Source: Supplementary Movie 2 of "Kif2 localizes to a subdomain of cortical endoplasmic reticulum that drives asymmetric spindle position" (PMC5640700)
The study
The authors use transparent embryos of the ascidian Phallusia mammillata to ask how the cell cortex influences astral microtubules and spindle position. They focus on the centrosome-attracting body (CAB), a specialised cortical structure in one pair of blastomeres (the B4.1 pair at the 8-cell stage).

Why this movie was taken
It is part of the basic description of microtubule organisation in live embryos. No perturbation is indicated. Microtubules are labelled with Ensconsin::3GFP (green); chromosomes and the CAB have no separate colour marker here. It is a single panel of confocal imaging, apparently a selected plane from a 4D series, labelled 8-16 Cell Stage, Vegetal View, with posterior at the bottom. The clock runs from 00:00 to 50:30, read as min:s; 102 frames imply about 30 s per frame. Scale bar 30 µm. White circles appear in at least the last frame; the available text does not explain them.

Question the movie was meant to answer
How are microtubules, asters and spindles arranged over time in the different blastomeres, and how does the posterior pair compare with the others?

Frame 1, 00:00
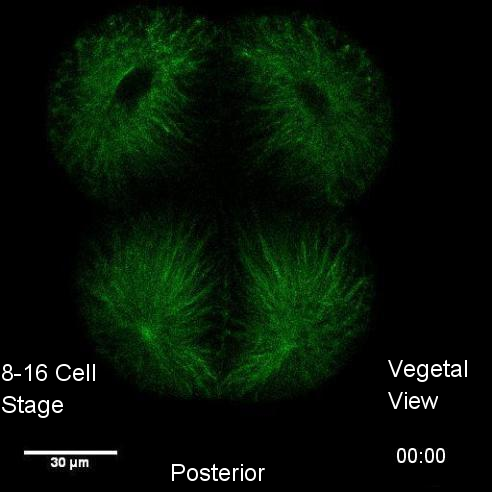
The four vegetal blastomeres of an 8-cell *Phallusia* embryo fill this plane: the anterior A4.1 pair and, below them, the posterior B4.1 pair. Ensconsin::3GFP binds along microtubules, so its signal reports the polymer network. Each cell's centrosomes organise microtubules that reach toward the cortex, where anchoring, pulling or pushing can position the centrosomes and later the spindle. The B4.1 cells also carry the CAB at their posterior cortex near the midline. From earlier work, this ER- and maternal mRNA-rich domain draws one spindle pole toward it, making the next division unequal and leaving a small posterior daughter that inherits the CAB and germline determinants. The unperturbed movie lets the A4.1 pair serve as CAB-free neighbours for comparison.

All four cells appear to be in interphase. The A4.1 cells have intact nuclei, seen as oval areas that exclude the probe, surrounded by long radial microtubules, and no spindle is visible. The B4.1 cells are already polarised: microtubules converge on a focus in the posterior half, probably a centrosome, and thick bundles run from it to the posterior midline, where the CAB should lie. Their nuclei are not clear here, probably lying outside this plane. The bundles suggest a link between centrosome and CAB before mitosis, but one frame cannot show whether they pull.

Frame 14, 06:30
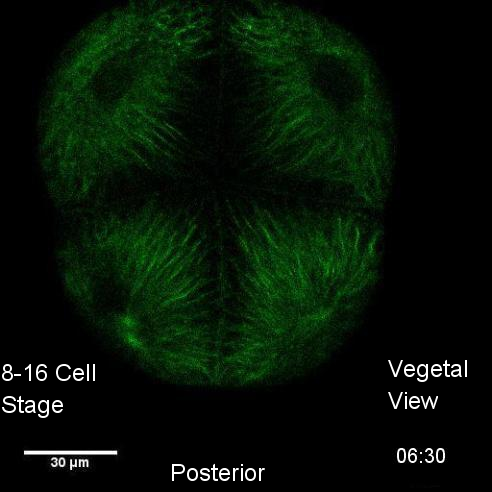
The B4.1 cells are still in interphase and are probably separating their duplicated centrosomes for the coming mitosis. Both cells show two neighbouring foci from about 01:30, in one of them against the posterior side of a nucleus that comes into view in the same frame, so a plane change probably helped reveal them. In that cell the foci stay only about 4-6 µm apart through 06:30, so no spindle has formed. In the sister, foci about 7 µm apart give way after about 04:00 to one visible focus, its partner probably leaving the plane. In both cells the foci end farther from the midline, and the bundles reaching the CAB region look weaker and less convergent. Thus the link has not drawn the centrosomes steadily toward the CAB, although tilt or drift in focus could contribute.

The A4.1 nuclei move toward the outer cortex while their microtubules fan inward; pushing from the contacts or pulling from outside could do this. Meanwhile the notches between A4.1 and B4.1 fill in as the blastomeres flatten together, probably through interphase adhesion and cortical relaxation.

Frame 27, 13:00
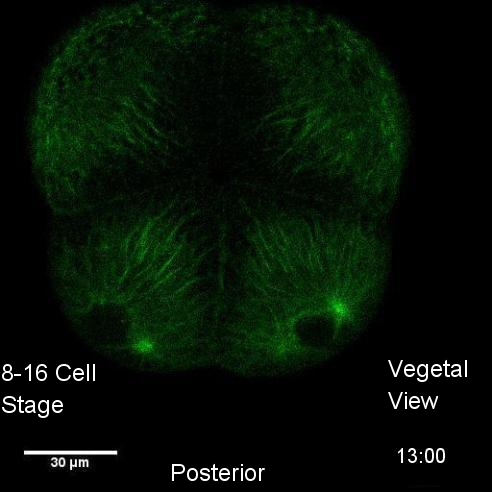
The B4.1 cells are probably moving from late interphase into prophase. Their centrosomes have separated around nuclei that still exclude Ensconsin::3GFP, so the envelopes appear intact and no spindle has formed. In one cell, a strong aster on the outer-anterior side of the nucleus and a weaker one on its posterior-medial side are both visible by 13:00. In its sister, the paired foci give way by about 11:00 to one compact focus, which shifts a few micrometres toward the midline; its partner has probably left the plane. Each B4.1 nucleus therefore has an aster on its CAB-facing side, an early hint of spindle orientation.

Meanwhile, long microtubules thin out as the foci brighten, consistent with centrosome maturation and faster microtubule turnover. Bundles near the posterior midline also fade, so no strong link to the CAB is visible here. The A4.1 cells show thinning but no foci, and their nuclei leave the plane. The posterior cortex draws in by about 5 µm and a notch about 3 µm deep opens at the midline between the B4.1 cells, which suggests rounding under rising cortical tension as mitosis approaches. The A4.1-B4.1 notches do not deepen clearly.

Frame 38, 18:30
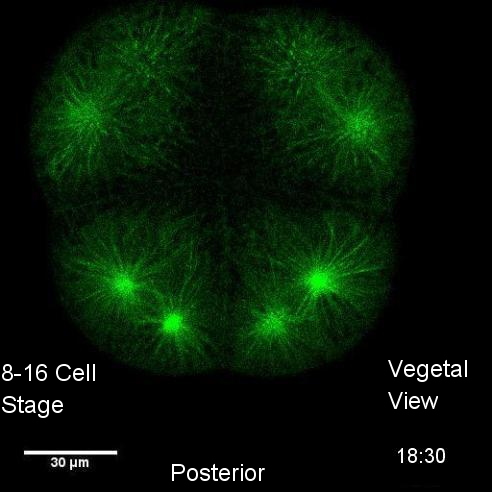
The B4.1 cells enter mitosis, probably reaching prometaphase. Their nuclei still exclude Ensconsin::3GFP at 16:00, but both dark areas fill almost together by about 16:30-17:00, consistent with nearly synchronous envelope breakdown. Paired asters now flank each nuclear site, and the missing partner in one cell reappears by 14:00, supporting the idea that it was out of plane. The asters brighten as the long interphase arrays fade, fitting centrosome maturation. No dense spindle is visible yet.

Each pair stays roughly 20 µm apart while shifting about 8-11 µm inward from the outer-posterior cortex, so the apparatus moves largely as a unit. Both axes point obliquely toward the posterior midline, but the CAB-side asters also move away from the posterior cortex, so orientation precedes any strong approach to the CAB. Net inward pulling or cortical pushing could explain this.

The A4.1 cells also build asters, first clear laterally, then joined by fainter anterior-medial partners. Their broader, dimmer foci could reflect later mitotic entry or depth.

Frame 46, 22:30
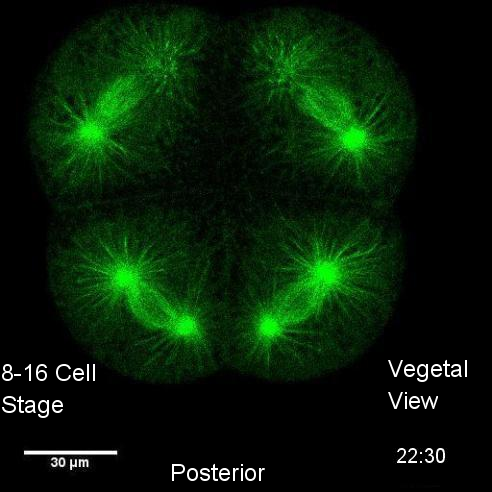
All four vegetal cells assemble bipolar spindles, probably passing from prometaphase toward metaphase, although unlabelled chromosomes leave the exact stage uncertain. In the B4.1 cells, curved microtubule bundles bracket a darker centre by 20:00, then fill in. Spindle bundles show in both A4.1 cells from 19:30, when a change of plane probably helps, and thicken over the next two minutes. The A4.1 lateral poles are now compact and bright, while the medial poles remain speckled, favouring depth or tilt for those persistently dim poles.

The B4.1 poles separate from about 19 to 24 µm, consistent with spindle elongation during assembly, perhaps aided by astral pulling. Their CAB-facing poles continue 1-4 µm toward the midline, and their earlier retreat from the posterior cortex stops, leaving them about 17-18 µm short of it. These poles carry smaller asters than the outer poles: rays fade to the same level about 8 µm from the inner poles and 12-13 µm from the outer ones. This asymmetry could reflect nearby cortex limiting microtubule growth, or tilt. Posterior notching deepens as the cells round, consistent with rising mitotic cortical tension.

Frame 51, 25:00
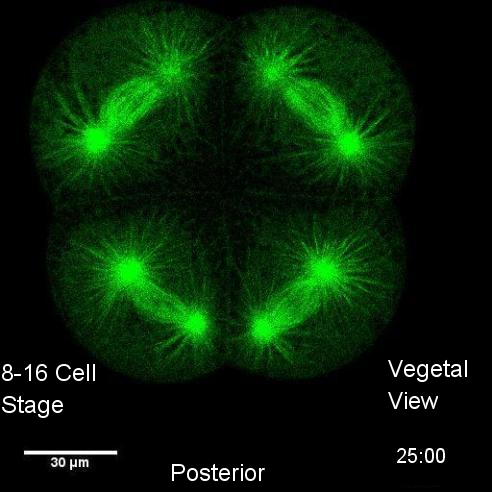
The four spindles are consolidating, probably in metaphase. The A4.1 spindles become fibrous barrels, and no central gap or rapid elongation signals anaphase, although chromosomes are unlabelled. The A4.1 medial poles resolve into focused asters in both cells at 23:30. This simultaneous change supports the earlier idea that they were out of plane or tilted, rather than newly assembled.

In the B4.1 cells, the CAB-facing poles continue toward the midline, by about 3 µm in one cell and 2 µm in the other, while the spindles lengthen from about 24 to 26 µm. In the first cell the outer pole moves nearly 2 µm medially but also 2 µm anteriorly, so it hardly advances along the spindle axis; in its sister it moves less than 1 µm. Slow elongation toward the CAB side therefore accounts for most of the inner poles' advance along the axis, with a sideways shift in one cell. There is little approach to the posterior cortex. The inner asters have short rays toward the midline and longer ones toward the posterior cortex, so microtubules could connect with the CAB region. Pulling there is plausible, but pushing from the outer aster could contribute.

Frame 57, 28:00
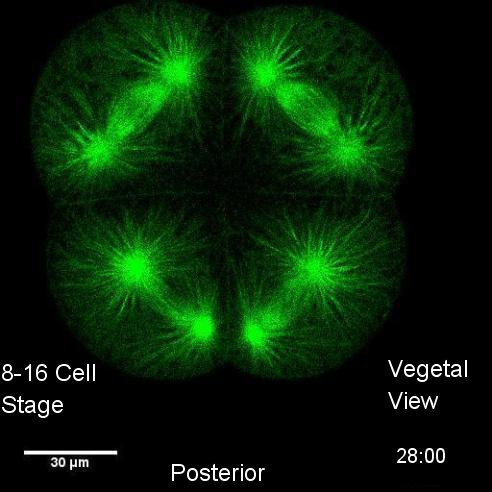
The B4.1 spindles are both lengthening and shifting toward the CAB side, probably late in metaphase or near anaphase onset. Their CAB-facing poles travel about 3 µm medially and posteriorly, closing the gap between the two sister cells' inner poles from about 21 to 16 µm and coming about 2 µm nearer the posterior cortex. The outer poles follow by 2-3 µm, mostly medially. Pole-to-pole length grows from about 26 to 28 µm, while the spindle centres advance about 1.5-2.5 µm along their axes, with 3-5 degrees of rotation toward the anterior-posterior axis. Because the trailing poles also move inward, elongation alone cannot explain the shift. Pulling near the CAB fits, as does pushing by the large outer asters, whose rays reach about 14 µm while the inner asters stay near 8 µm.

The B4.1 midzones dim gradually through 28:00. One had also faded abruptly at 25:30 when the plane changed, but the slower loss could be early anaphase.

The A4.1 spindles keep their barrel shape and lengthen from about 33 to 35 µm after 25:30. Their centres drift by about 2 µm, mainly sideways, and hardly move along their own axes. The difference in B4.1 is therefore a shift toward one pole, rather than movement as such. Both A4.1 asters have similar reach, about 10-11 µm.

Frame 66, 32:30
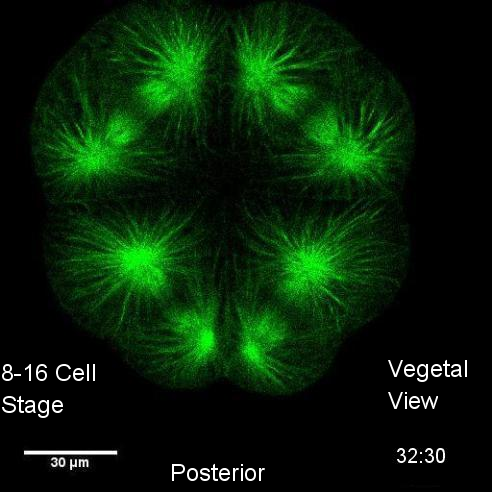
All four vegetal cells go through anaphase, and cleavage is beginning. The A4.1 spindles split centrally from about 30:00-31:00, leaving half-spindle remnants beside each aster and a microtubule-poor gap between. Their poles move apart from about 35 to 40 µm with both ends moving outward, while astral rays lengthen, consistent with anaphase B and cortical pulling; chromosomes remain unseen.

The B4.1 spindles also open a central gap, making early anaphase more likely for their previous dimming, and lengthen from about 28 to 33 µm. Elongation now dominates: the outer poles drift 1-3 µm anteriorly, while the CAB-side poles move 4-5 µm posteriorly, turning the axes a further 8-9 degrees toward anterior-posterior. The posterior cortex bulges outward by a similar amount, so the CAB-side poles stay about 14-16 µm from it; their posterior motion alone is not evidence of closer approach to the CAB. These inner asters stay smaller, but some rays now reach toward the posterior cortex.

By 32:00 the B4.1 flanks indent between the asters and the posterior ends bulge, so furrows are probably forming off-centre and marking out smaller CAB-side daughters. The A4.1 outer cortex only flattens between its asters, suggesting slightly later ingression there.

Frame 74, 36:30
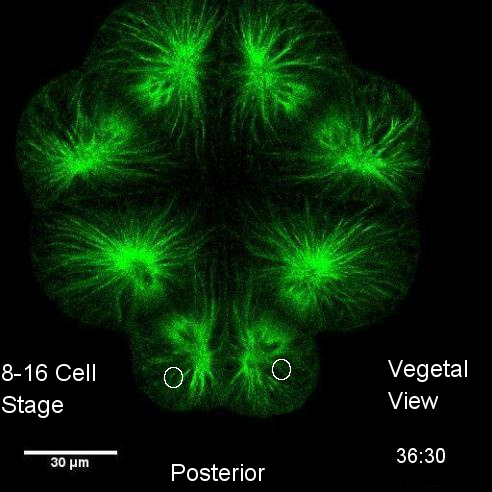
The four vegetal cells are probably in telophase, with cytokinesis advancing. Small dark pockets open in the half-spindle remnants on the midzone side of each aster, by 34:00-34:30 in one CAB-side remnant and by about 36:00 in most others. They are probably chromosome masses or reforming nuclei that exclude Ensconsin::3GFP, which supports the earlier anaphase call.

B4.1 furrows deepen by about 7-9 µm while the posterior cortex bulges about 8 µm outward, marking out smaller CAB-side daughters. The A4.1 outer furrows become distinct from about 34:00, confirming their lag, and divide those cells more evenly.

The B4.1 pole-to-pole distance grows from about 33 to 38-39 µm by 35:30, after which the poles broaden too much to place. The CAB-side foci stretch into arrays along the midline, with splayed bundles reaching toward the posterior cortex. The pericentriolar material is probably dispersing under cortical pulling, and the bundles may renew contact with the CAB region. Circles drawn on the movie from 35:30 lie within the two small posterior daughters; the authors mark the same small cells after unequal cleavage in related movies, so the circles probably label the CAB-inheriting pair rather than a structure.

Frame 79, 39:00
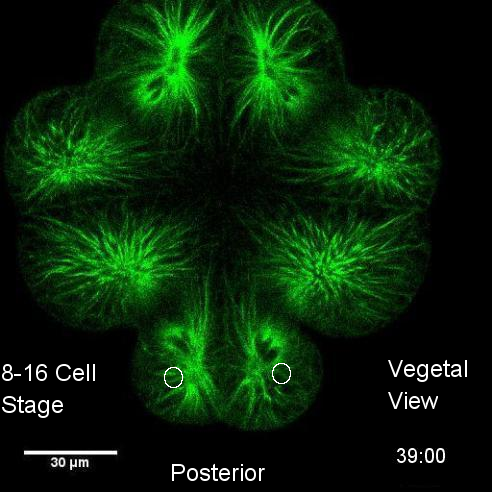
The daughter cells are probably finishing telophase and rebuilding interphase microtubule arrays. Furrows deepen by several micrometres between the A4.1 daughters and on both B4.1 flanks. The CAB-side daughters round up and bulge about 4 µm farther posteriorly, though abscission cannot be judged here.

The outer A4.1 daughters and large B4.1 daughters lose their compact aster cores after about 37:30, leaving broad arrays of short microtubule segments. Centrosomes are probably shedding pericentriolar material, but their dark nuclear pockets fade at the same time and the whole field changes at 38:00-39:00, so the plane probably now cuts above the centrosome.

The anterior-medial A4.1 daughters keep sharp pockets, and their asters resolve into two bright zones roughly 12 µm apart along the midline, across the former spindle axis. This could be centrosome splitting or flattening under cortical pulling, brought into view partly by the new plane. The CAB-side arrays stay similarly elongated, and their posterior bundles persist, so midline elongation is not unique to CAB cells; the posterior fan is the better candidate for a CAB-linked feature.

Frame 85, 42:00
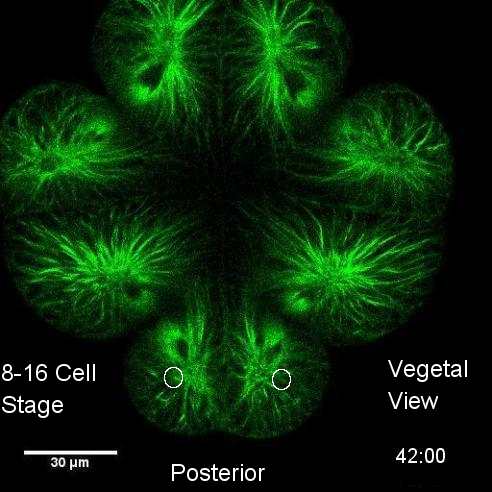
The daughter cells are probably entering interphase, with nuclei re-forming as mitotic asters loosen. In the anterior-medial A4.1 daughters, the dark pockets widen from narrow slits to about 8-10 µm, consistent with chromosome masses fusing and nuclei swelling by import. Pockets also reappear in the large B4.1 daughters, by about 40:30 in one and 41:30 in the other; this favours the earlier idea that they had left the plane, though growth could contribute.

Bright microtubule patches cap several pockets on the side facing the sister across the furrow, probably remnants of the central spindle. Meanwhile the two zones in each anterior-medial daughter blend into one extended array, so lasting centrosome separation is not supported. The large B4.1 daughters grow longer, clearer bundles, fitting more stable interphase microtubules.

The CAB-side cells' posterior fans thin and dim, so any strong CAB contact is weakening or leaving the plane. Outer cell outlines widen by about 4-5 µm and the A4.1-B4.1 notches fill in, suggesting cortical relaxation and spreading.

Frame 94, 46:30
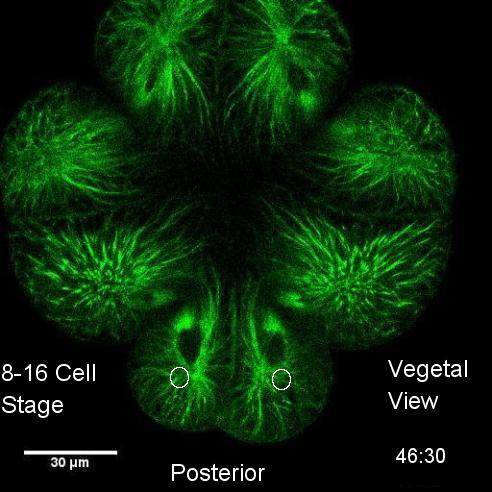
The CAB-side daughters are now in interphase and rebuilding a polarised array around enlarging nuclei. One nuclear profile grows from about 4 x 6 to 7 x 11 µm and its sister also enlarges, consistent with nuclear import and chromatin decondensation. Most of the gain comes in two sudden steps, at 42:30 and 46:00, when the whole field changes plane, and between them the first profile hardly grows and the sister's shrinks, so the growth rate cannot be read here. From 43:00 their microtubules converge on a clearer focus, probably the centrosome, at each nucleus's posterior-medial side. Bundles run from it forward along the midline and back toward the posterior cortex, echoing the B4.1 arrangement at 00:00. The earlier fading of the posterior fans was therefore not a lasting loss, although the CAB itself is unseen and attachment remains a guess.

The anterior-medial A4.1 daughters also gather compact foci, but with more radial arrays. In the large B4.1 daughters, short dots replace the central convergence as the nuclear pockets vanish, probably microtubules cut end-on off the centrosome plane. The central-spindle remnants compact beside the B4.1 furrows, probably flanking midbodies.

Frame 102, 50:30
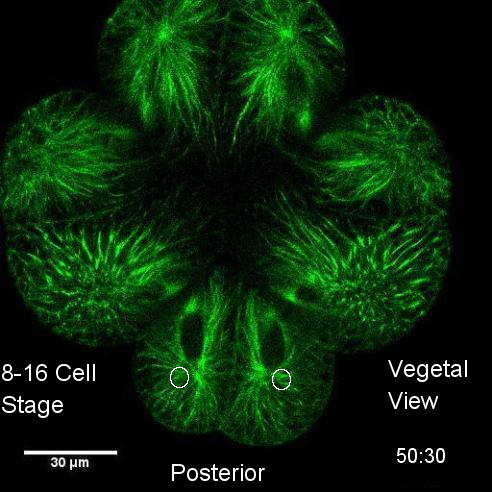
The CAB-side daughters keep enlarging their interphase nuclei while their centrosomes hold still. Both nuclei reach about 14-15 µm along the anterior-posterior axis and 7 µm across. One lengthens steadily, by about 3 µm between 48:00 and 50:30, which fits continued nuclear import; its sister gains most of its length in a single step at 48:00, when the plane changes. The elongated shape is perhaps imposed by the microtubule bundles along their medial side. Each focus moves little and stays on the nucleus's posterior-medial side. Its posterior rays fan out more finely, so the array remains CAB-oriented without evidence of net pulling.

The anterior-medial A4.1 daughters keep radial arrays around single foci as their nuclear pockets fade, probably out of plane. In one large B4.1 daughter, a nuclear pocket reappears beside its central-spindle remnant from about 49:00, favouring a plane change for its earlier loss. Remnants persist beside the furrows, though one CAB-side patch dims, suggesting slow disassembly. No new spindles appear, so the movie ends in interphase.

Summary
Centrosomes and cortex together decide where each vegetal blastomere divides. At 00:00 all four cells were in interphase, and B4.1 microtubules already ran from a posterior focus toward the presumed CAB site. B4.1 centrosomes separated around intact nuclei by about 13:00. Nuclear exclusion was lost at about 16:30-17:00 as asters brightened and long interphase arrays thinned, consistent with mitotic entry. Spindles formed by 22:30. Between 22:30 and 28:00 the B4.1 spindles lengthened slowly, from about 24 to 28 µm, and after 25:00 their centres also shifted about 2 µm along their axes toward the CAB side. The A4.1 spindles moved sideways by a similar distance but not toward either pole. Anaphase elongation was clear by 30:00-32:30. The B4.1 inner poles then moved posteriorly, but the posterior cortex bulged out as fast, so their distance from it stayed near 14-16 µm. Furrows then cut off two small CAB-side daughters by 36:30-39:00, whereas A4.1 divided more evenly. Asters loosened, nuclei grew and interphase arrays returned by 46:30-50:30. In the CAB-side daughters, centrosomes again sent bundles posteriorly, so the polarised arrangement was rebuilt after division. CAB-based spindle attraction is known from earlier work (reviewed in PMC8691831) and fits these movements, but this movie does not measure force.

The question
The movie answers the descriptive question partly. It clearly shows arrays cycling from long interphase microtubules (00:00) through compact asters (18:30) and bipolar spindles (28:00) back to interphase (50:30). The posterior pair differs in having converging posterior bundles (00:00), spindles displaced toward the posterior midline with smaller inner asters (28:00), and unequal daughters (39:00). A4.1 cells hold longer, more evenly placed spindles, about 35 against 28 µm at 28:00. The circles probably just mark the two small CAB-inheriting daughters, as in the authors' related movies. The movie does not show how the CAB causes unequal division: the CAB and chromosomes are unlabelled, there is no perturbation, and a single plane hides tilt and depth. The plane also changes abruptly several times, so sudden appearances and size jumps need care. In a related movie, Kif2::Tom marks the CAB on the posterior midline cortex, which supports the presumed site. Animal blastomeres are not assessed.

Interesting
First, B4.1 inner poles moved away from the posterior cortex before 18:30 while drifting medially, came about 2 µm nearer to it at 25:00-28:00, then held that distance through anaphase as the cortex bulged. Attraction to the CAB may act mainly around metaphase, with the cortex and pole then moving together. The sequence is moderately certain in this plane; the mechanism is a guess. Three-dimensional tracking with a CAB marker and laser cuts of astral microtubules at each stage would test it.

Second, B4.1 inner asters stayed smaller than outer ones at 22:30-32:30, with rays reaching about 8 µm against 12-14 µm, while the two A4.1 asters matched at about 10-11 µm once both were in focus. The CAB cortex might shorten microtubules, or nearby membrane might simply limit them. The asymmetry is fairly certain, though tilt may exaggerate it. EB-protein tracking of growth and shrinkage, with CAB ablation or inhibition of a candidate depolymerase such as Kif2, could separate these.

Third, anterior-medial A4.1 daughters also stretched their arrays along the midline at 39:00, across the former spindle axis. General telophase cortical forces may flatten pericentriolar material without a CAB. Confidence is moderate; a centriole marker plus dynein inhibition would distinguish this from centrosome splitting.

